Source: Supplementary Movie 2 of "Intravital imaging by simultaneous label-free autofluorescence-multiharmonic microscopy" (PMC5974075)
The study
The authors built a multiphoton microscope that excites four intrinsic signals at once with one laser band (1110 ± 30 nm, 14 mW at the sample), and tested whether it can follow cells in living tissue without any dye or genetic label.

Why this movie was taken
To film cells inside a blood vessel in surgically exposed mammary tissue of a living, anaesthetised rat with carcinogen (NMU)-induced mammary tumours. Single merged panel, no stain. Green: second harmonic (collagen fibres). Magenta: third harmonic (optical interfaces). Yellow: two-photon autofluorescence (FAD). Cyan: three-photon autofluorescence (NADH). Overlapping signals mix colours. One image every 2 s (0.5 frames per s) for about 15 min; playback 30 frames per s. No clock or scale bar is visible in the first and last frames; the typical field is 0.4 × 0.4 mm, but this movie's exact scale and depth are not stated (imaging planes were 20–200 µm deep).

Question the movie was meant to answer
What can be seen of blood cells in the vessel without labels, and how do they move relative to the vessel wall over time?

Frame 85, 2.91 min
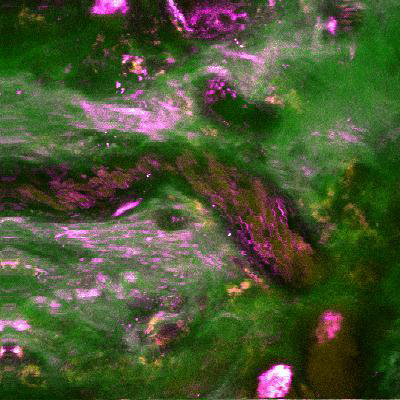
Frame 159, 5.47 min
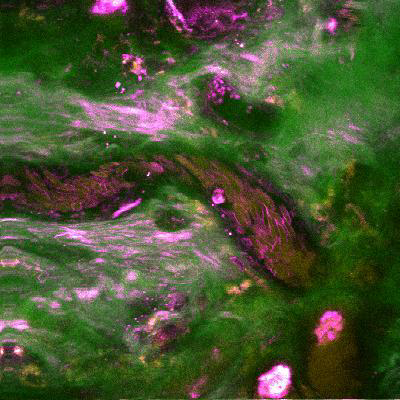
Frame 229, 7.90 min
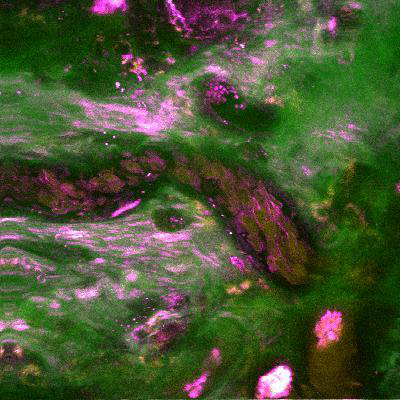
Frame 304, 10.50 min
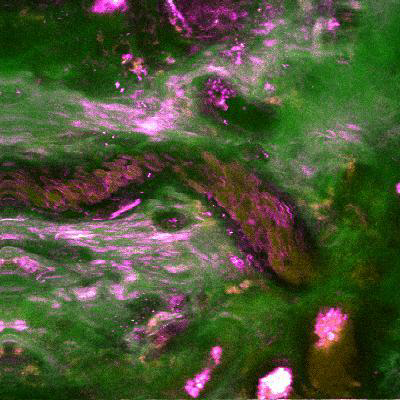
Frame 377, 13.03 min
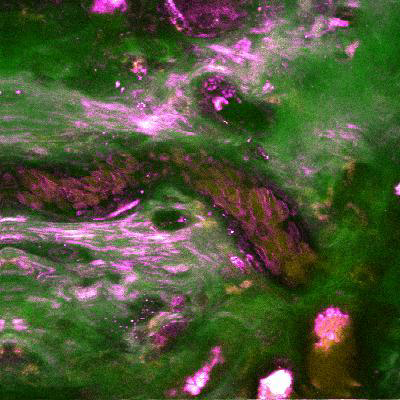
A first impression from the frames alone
A granular third-harmonic body grows in one direction into an FAD-range oval, then gains FAD-range signal. Seen: in the kymograph the edge of the body nearer the vessel stays almost fixed, while the opposite edge advances steadily into the oval from about 1 to 11 min. The advance is roughly 35-40 µm if the field is 0.4 mm, or about 4 µm/min. A mixed third-harmonic and FAD-range signal then spreads through the deeper part from about 9-10 min. The body starts as a faint cap and becomes lobed and granular. Inference: the oval has the same weak FAD-range signal as the perfused lumen but no changing third-harmonic streaks, so it could be a second, slow or stalled vessel segment in which leukocytes or platelets accumulate. The later FAD-range gain could mean activated, flavin-rich cells or oxidised lipid. The oval could instead be a duct or fat-associated space, and a tilted surface drifting through focus could also give one-sided growth. Established: granulocytes accumulate at injured or laser-stressed tissue within minutes.

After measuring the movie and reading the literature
A fixed clump grows in a blood-coloured oval
During 15 minutes of laser scanning in a live rat, one fixed clump of bright grains grew at one end of an oval coloured like blood, and the clump and the oval slowly became more fluorescent, while the neighbouring flowing vessel did not; what the clump is and what made it grow are untested.

What cannot be tested comes first: there is no z-stack, label, separate channel or unexposed field, so cell type, stasis and cause stay open. What follows is one body in one movie.

Below the flowing vessel lies an oval with the weak yellow-brown signal of blood. It starts nearly featureless. Within about a minute a faint third-harmonic cap appears at the end nearest the vessel and becomes a lobed, granular body. Its area in breathing-matched frames rises from 40 to 774 pixels by frame 170 and to 1211 by the end, in 14 of 14 steps.

The obvious worry is focus. Breathing pushes the plane away briefly, abolishes the body, and drops the correlation of neighbouring collagen to about 0.88. While the body grew most, plateau frames kept 0.982-0.998 of the starting collagen pattern, and no early breathing phase showed a large body. The main growth is therefore real in this plane. The correlation keeps declining, to 0.92-0.94 after frame 320, with about 5 pixels of drift, so the late slow enlargement is insecure.

The first reading needs correcting. The scale bar in Fig. 3a makes the field about 0.2 mm, so the front advanced about 15 µm, fast for about 3.5 minutes and then nearly stopping.

The fluorescence gain lags, as claimed. Core third harmonic peaks at 6-7 minutes and falls while FAD-range signal keeps rising. The lower oval also gains (43 to 57), whereas 2 of 2 perfused-vessel regions do not. Green also rises in tissue just above the oval, so the gain is not strictly confined. Photo-enhancement of red cells and scanning-induced fluorescence are published and need no activated cells, but neither was tested here.

My best reading, at about 40%, is a fixed aggregate of platelets and/or leukocytes in a poorly flowing segment. Immobile grains and small growth steps (68 frame pairs, largest 60 pixels) fit. Against it, the oval has almost no third-harmonic signal and no red-cell outlines, which still red cells in focus should show. It may be blurred by depth, or not be packed blood. A neutrophil cluster, a light-damage product and a duct remain possible.

Of three other bodies measured in this field, two grew and one was near full size from the start. Neither other time-lapse movie shows the same event, though each shows related growth.

The paper's text does not mention it; the oval and cap sit unmarked in Fig. 3a. A referee raised imaging damage for movies 4 and 5 only. Aggregates and light-induced fluorescence are both known, so this is one new case of a known kind.

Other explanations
1. Neutrophil cluster or swarm, inside or outside a vessel (0.2). For: the paper shows THG-bright neutrophils and swarms, and a neutrophil rolls in this movie. Against: no whole-cell-sized step among 68 frame pairs; the pattern is nearly frozen over minutes. Cells entering from depth could still look gradual.
2. Photodamage product without cell recruitment (0.2). For: one neighbouring body saturates to white; two white spots grow in movie 3; scanning-induced growing fluorescence and photo-enhancement of red cells are published. Against: early growth is mainly third harmonic (core THG 26 -> 107 while FAD-range 55 -> 66). No unexposed comparison exists.
3. Duct or other space with secretion, debris or lipid granules collecting in it (0.12). For: no flow seen, almost no THG in the oval, and no red-cell outlines. Against: colour and dark rim resemble the adjoining vessel by eye.
4. Tilted surface or tissue moving through focus (0.08 for the main growth; a substantial share of the late growth). For: collagen correlation declines steadily and drift is measured. Against: 0.982-0.998 during the main growth versus about 0.88 for one breathing excursion.

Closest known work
Nearest opened: PMC5974075 (source). Same: THG accumulation over minutes, quantified for the extravascular swarm in Fig. 4i. Differs: migrating cells, 70 min, another site.
PMC12407279 (passages opened). Same: growing autofluorescence as a phototoxicity sign at 1030-1110 nm on SLAM-type systems, with photo-enhancement of red cells. Differs: no vessel aggregate in the passages read.
PMC4208781 (passages opened). Same: repeated label-free scanning makes fluorescent spots grow, including in living mouse cortex beside flowing blood. Differs: two-photon fluorescence/CARS, no THG body.
PMC10939229 (passages opened). Photodamage monitoring in chicken breast; no vessel.
PMC7880241 (passages opened). SLAM review; nothing on aggregates in the passages read.
PMC8913794 (abstract only). Deliberate laser injury giving thrombi in mesenteric veins.
PMC6828708 (abstract only). Adherent neutrophils promote venular platelet aggregation.
PMC5109028 (abstract only). THG separates leukocyte types.
What is left as new: one unreported instance of a granular THG body growing first, with FAD-range signal rising later, recorded without labels.

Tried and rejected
Focus drift as the main cause: rejected for the main growth, kept for the late part. Full-size body at a nearby depth at the start: not seen in any breathing phase of the first 20 frames (max 102 px), but excursions sample mainly one direction and an unknown distance, so not fully excluded. Laser or display gain change: rejected, FAD-range flat or falling in 2 of 2 perfused regions. Repeated frames: none. Reader's 0.4 mm scale and steady advance: rejected. NADH: values small (0-26) and affected by red saturation; no claim. Stasis: not established, because depth blur could hide flow and the oval lacks red-cell outlines. My earlier wording that the fluorescence rise was confined to the oval and body: withdrawn, since green also rises just above it. Searches for label-free THG imaging of thrombi found no match; these covered titles and abstracts only.

